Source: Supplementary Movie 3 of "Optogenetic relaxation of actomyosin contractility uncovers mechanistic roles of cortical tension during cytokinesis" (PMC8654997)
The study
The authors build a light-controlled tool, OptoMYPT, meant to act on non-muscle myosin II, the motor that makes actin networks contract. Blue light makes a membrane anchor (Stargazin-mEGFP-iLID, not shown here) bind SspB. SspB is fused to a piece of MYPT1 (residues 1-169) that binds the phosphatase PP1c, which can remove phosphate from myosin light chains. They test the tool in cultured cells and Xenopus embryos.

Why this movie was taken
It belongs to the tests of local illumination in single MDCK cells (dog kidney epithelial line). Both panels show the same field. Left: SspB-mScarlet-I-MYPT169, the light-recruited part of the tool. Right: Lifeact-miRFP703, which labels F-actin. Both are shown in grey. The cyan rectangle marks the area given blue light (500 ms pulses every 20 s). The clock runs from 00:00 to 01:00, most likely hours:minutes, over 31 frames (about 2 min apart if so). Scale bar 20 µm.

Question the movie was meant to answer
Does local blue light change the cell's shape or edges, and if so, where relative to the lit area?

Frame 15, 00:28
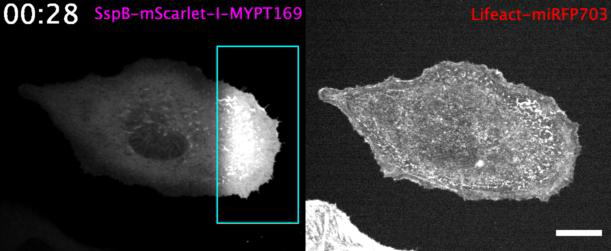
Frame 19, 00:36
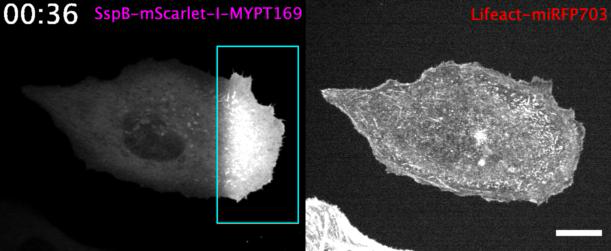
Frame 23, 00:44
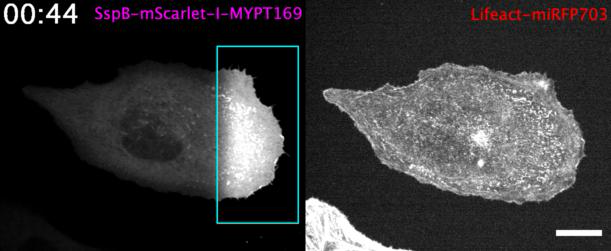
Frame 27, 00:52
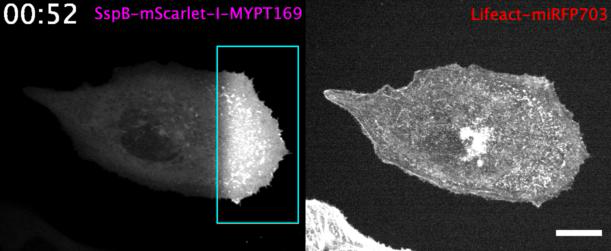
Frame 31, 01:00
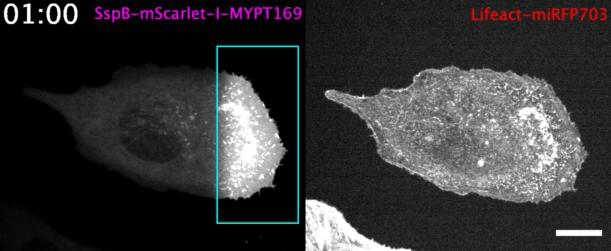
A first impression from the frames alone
A dense actin mass nucleates beside the nucleus, becomes an arc and travels into the region of tool recruitment. Frames: a small Lifeact cluster appears around frame 18, stays nearly in place while growing until about frame 27, then stretches into an arc that crosses the light border by frame 30 and is a crescent inside by frame 31. The switch from long stationary growth to fast travel is abrupt. Known: dorsal ruffles and cortical actin waves can propagate in this way. Inference: lower cortical tension, a phosphoinositide gradient or the new cell polarity may set the direction; the route taken by the first front argues against light as the only guide.

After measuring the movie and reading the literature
Actin wave drifts into the lit end
Late in the movie of one cell, a patch of actin that had sat beside the nucleus for about 16 minutes opens into an arc and sweeps into the lit end, but actin waves also occur in this cell before light and in one control cell without the myosin-relaxing part, so steering by light is neither shown nor ruled out.

First, what could not be tested: whether light steers the wave. That needs the light moved or off in the same cell and directions scored over many cells. There is 1 event in 1 cell.

The event itself is real. A small actin-rich patch appears at the right edge of the nucleus at frame 18 and grows from 17 to about 80 µm² by frame 25 while staying put. It then spreads, opens into an arc, crosses the light border at frames 29-30 and ends as a crescent in the lit end. The right-hand side stands at 4-6 µm through frame 27 and then moves at about 4 µm/min. The first expansion, frames 26-27, goes left and down, away from light; only then does it turn right.

Other cells argue that light is not needed. This cell has a larger actin wave in its one unlit frame; one part then runs to the lower right and another up towards an unlit edge. In Movie 2 the single SspB-only control makes two arcs before its light, both far from the rectangle. The single MYPT169 cell there has a perinuclear patch that fades without travelling to the lit side. So arcs occur without light and without MYPT169. On direction the count is small and mixed: of three fronts followed in the main cell under light, two ended in the lit end, one of which had reached that border before light. The lit end is also the broad end, so shape and light cannot be separated.

The arcs raise the tool channel about 1.2-fold where there is no local light, control included. I infer local thickening or folding, as in dorsal ruffles, but two measures at the seed disagree and a ventral wave is not excluded.

Fig. 2h shows this cell, crescent included, but marks only tail retraction. Keyword reading of text, supplement and reviews found no discussion of waves. The nearest known result is that ruffles start spontaneously from points, follow cell shape and split into arcs (PMC4289068). They do not need myosin II activity (PMC3080874) and can be biased by a growth factor gradient (PMC5902610). Ventral waves are the other known kind (PMC3206032).

The first reader was right about the structure and properly cautious about light. What remains odd is the static seed of about 16 minutes, which neither the early wave nor the control arcs showed. I rate a spontaneous wave about 75% likely and steering by local relaxation about 12%.

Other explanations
(a) Local myosin relaxation, or the polarity it sets up, attracts the wave: about 12%. For: 2 of 3 fronts in this cell under light ended in the lit end, including this one. Against: first breakout away from light; about 16 min of continued illumination with no movement after the seed appeared; 1 of 3 fronts went to an unlit edge; 0 of 1 patch in the Movie 2 MYPT169 cell moved to light; the lit end is also the broad end, so light and shape are confounded. (b) Within the main account, ventral adhesive wave rather than dorsal ruffle: about 20% of the total. For: spots and arcs, and PMC3206032 reports 1.61 ± 1.06 µm/min. Against: tool-channel rise and this wave's 4 µm/min. (c) Focus, drift or bleed-through: under 3%; the static dot and outline stay put while the arc crosses 30 µm. (d) Vesicles or Golgi being carried: about 5%; a poor fit to a widening arc of 230 µm². (e) The slow seed is a tool effect (leak or global): about 5%, untested.

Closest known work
Nearest: PMC4289068 (opened, keyword passages): circular dorsal ruffles form spontaneously in serum, start from points, expand, mimic cell shape and can split into arcs. Different: fibroblasts; growth there slows from the start, whereas here a seed waits about 16 min; they avoid the nucleus, whereas this seed sits at its edge. PMC5481797 (opened): ruffles as bistable actin fronts without contractility. PMC3080874 (opened): frequency and speed in mouse fibroblasts insensitive to myosin II/ROCK inhibition. PMC5902610 (opened): RAB35-driven travelling ruffles, polarised by a growth factor gradient, preceding lamellipodia. PMC3206032 (opened): ventral F-actin spots and waves in U2OS, integrin waves more frequent in blebbistatin. What is left as new: one MDCK example with a long static seed stage. Searches on MDCK waves and optogenetic or myosin-guided waves found no myosin-relaxation-guided wave, limited to openly licensed titles/abstracts.

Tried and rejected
1) That the seed lacks tool signal until it moves: a ring ratio gave 0.93-1.05 at frames 18-26, but the seed overlaps the tool-poor nucleus; a same-mask comparison with frames 13-17 gave a gradual rise, 1.09 at frame 19 to 1.34 at frame 27, then 1.21, 1.09 and 0.94 at frames 28-30. The two measures disagree and the nucleus appears to shift, so no claim is made about a change at the switch, and the raised tool signal on the arc is only moderate evidence. 2) Extra recruitment at the arc inside light: mean ratio flat, 1.08-1.11 with the frame-31 mask; the saturated fraction rises in the arc at frame 30 (0.03 to 0.54) and is 0.42 at frame 31, but clipping prevents a measure. 3) Blob tracking of control arcs merged with edge actin and label; a radial profile was used, itself irregular at some angles. 4) Puncta behind the arc were seen by eye only, and puncta exist before it, so they do not show fluid uptake.

